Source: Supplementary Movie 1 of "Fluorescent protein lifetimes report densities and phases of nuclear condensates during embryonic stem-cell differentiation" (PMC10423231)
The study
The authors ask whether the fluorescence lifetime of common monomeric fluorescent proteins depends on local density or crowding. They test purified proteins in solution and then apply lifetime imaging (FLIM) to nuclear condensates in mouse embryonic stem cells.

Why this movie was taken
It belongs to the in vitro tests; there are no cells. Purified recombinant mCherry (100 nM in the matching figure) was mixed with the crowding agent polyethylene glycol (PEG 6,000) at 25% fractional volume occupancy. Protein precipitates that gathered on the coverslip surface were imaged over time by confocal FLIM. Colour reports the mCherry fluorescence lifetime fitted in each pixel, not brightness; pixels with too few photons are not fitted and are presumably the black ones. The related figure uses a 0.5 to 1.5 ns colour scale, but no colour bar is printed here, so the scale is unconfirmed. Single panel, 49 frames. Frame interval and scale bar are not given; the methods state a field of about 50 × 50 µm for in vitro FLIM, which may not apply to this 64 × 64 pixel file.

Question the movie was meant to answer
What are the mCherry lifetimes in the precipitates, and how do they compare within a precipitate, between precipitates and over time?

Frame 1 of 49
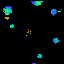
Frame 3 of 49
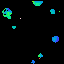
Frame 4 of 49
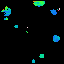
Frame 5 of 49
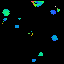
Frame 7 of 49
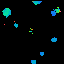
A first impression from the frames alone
The late central particle forms where a dim cluster had recurred since frame 1. Sparse, scattered and often extreme-lifetime pixels recur near one central place at frames 1, 4, 5, 7, 9 and 16, with nearby pixels at others. A ragged hook there at 39 becomes a compact, mostly shorter-lived particle by 40 and persists to 49. The notes treated these as separate appearances. Inference: one site or particle was probably present throughout, either hovering out of focus or repeatedly seeding clusters until a lasting aggregate formed. It offers a same-object comparison in which sparse signal goes with long, scattered values and filled signal with short ones. Growth with compaction and photon-dependent fit bias predict the same pattern.

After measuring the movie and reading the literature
Dim flickering spot precedes a late central particle
A faint, flickering signal really does sit near the middle of the field early in the movie and a compact particle appears near there later, but the movie cannot show that they are the same particle, and the longer lifetimes of the faint stage may simply reflect too little in-focus light.

The movie shows clumps of a red fluorescent protein precipitated by a crowding polymer, coloured by fluorescence lifetime. The first reader noticed scattered, long-lifetime pixels returning near the centre before a compact, shorter-lifetime particle formed there. The decisive test, raw light below the fit threshold between the two stages, cannot be run: the files hold no intensity or depth. What follows concerns one site in one movie.

The early signal is real. Fitted pixels occur in the central disc in 10 of the first 16 frames, 48 pixels against 0.8 expected from stray pixels elsewhere. Frame 8, which the reader was not shown, holds the clearest early clump.

Continuity is not shown. Only 1 of the 21 frames from 17 to 37 has any pixel there, not reliably above background. The late particle appears in frame 39, 5 pixels from the early centroid. A random birth would land that close about 3% of the time, a test chosen afterwards, and other particles wander 2.7 to 8.5 pixels over such a gap. One returning particle and two different ones are about equally likely. Repeated seeding is not supported: the late particle starts near full size and later shrinks.

The colour contrast is partly general. At birth the late particle is ragged and green; one frame later it is compact and blue with almost the same pixel number. Across both movies, 15 of 18 newly appearing objects start longer-lived than they continue, and 11 of 18 are also sparser. In the second movie all 11 tracks link filling with shorter lifetime, five significantly. In this movie only 6 of 12 do, one significantly, and step changes show no link. When filled objects briefly become sparse, the sparse frame is longest in only 2 of 5 cases. Filled particles here also change colour without changing fill. These counts weaken any single explanation.

My preferred one, at about 60%, is a particle moving in and out of focus, with long-lifetime background light mixed into its dim pixels, which are fitted from as few as 30 photons. A simulation with assumed photon numbers gives the shift only if background is added. True compaction remains possible, and a related condensate study lists lifetimes as independent of intensity and depth.

The source paper reads lifetime changes between frames as density changes, but does not discuss sparse pixels, focus or this particle. Light mixing and low-photon imprecision are known. The finding is a real but ordinary case: a caution against reading sparse objects as low-density stages without photon counts.

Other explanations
1. Two different particles (about 45%). For: 1 of 21 frames with any pixel in 17-37; another dim cluster nearby in frames 43-45; other interior births at frames 10 and 33. Against: random birth within 5 px is about 3%, post hoc.

2. Repeated seeding at one surface site (about 5%). For: recurrence at one place in 10 of 16 early frames. Against: centroid wanders several px, the late particle appears at near full size in one frame and later shrinks.

3. Real compaction with lifetime shortening, or other true lifetime change, the paper's density reading (about 25%). For: the authors' reading; colour changes at constant fill in the main movie; births starting long and sparse fit it too. Against: 16 to 17 px between frames 39 and 40, and green again at 42 and 46.

4. Photon-count or fit bias without background as the whole cause (about 10%). An ideal estimator gives almost no shift; the instrument's tail fit is untested.

5. Noise, scan or compression artefact making the early pixels (<1%).

Rivals 1-2 concern identity; 3-4 concern lifetime (remaining ~5% unassigned); the figures are not one sum.

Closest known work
PMC10423231 (source, opened): nearest. Same particles; reports frame-to-frame lifetime change as density, not linked to fill, photons or focus.

PMC13015704 (opened, passages): photons of neighbouring emitters mixed in one pixel give apparent intermediate lifetimes mistaken for environment. Same mixing principle; cell labels, not precipitates over a dissolved pool.

PMC9544871 (opened, passages): lifetime precision worsens at low photon number and background affects the fit by method; but it reports no discernible bias from photon number for the centre-of-mass method, which counts against pure photon bias.

PMC13113973 (opened, passages): FLIM of protein condensates on the same maker's confocal system; reads short lifetimes as dense structure, and its supplementary titles state that lifetimes were independent of intensity and consistent across imaging depths. That counts against my focus reading, although in another protein and dye.

PMC10284079 (opened, passages): out-of-focus background as a FLIM problem in autofluorescence.

PMC12666831: search abstract only.

What is left as new: only the description of this one recurring site and the count of sparse, long first frames (15 of 18 births). No paper found in 10 or fewer searches describes it.

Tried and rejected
- Scattered noise or repeated frames as the source of early pixels: rejected.
- Continuous presence through frames 17-37: not supported (3 px in 1 of 21 frames, p = 0.09).
- A general fill-lifetime rule in the main movie: not supported (6 of 12 tracks negative, step rho -0.07).
- Reversibility as strong evidence for focus: withdrawn after counting (sparse frame longest in 2 of 5 reversals).
- "Smaller means longer" among filled particles: opposite (area vs U rho +0.26, +0.22).
- Pure photon noise as cause of a long shift: rejected for an ideal fit only.
- Absolute lifetimes: dropped, scale unprinted and figure scales conflict.
- Global focus loss or bleaching: fitted pixels fall from about 210 to about 100 per frame; it may contribute and was not separated.
- A check failed on a syntax error and gave no result.

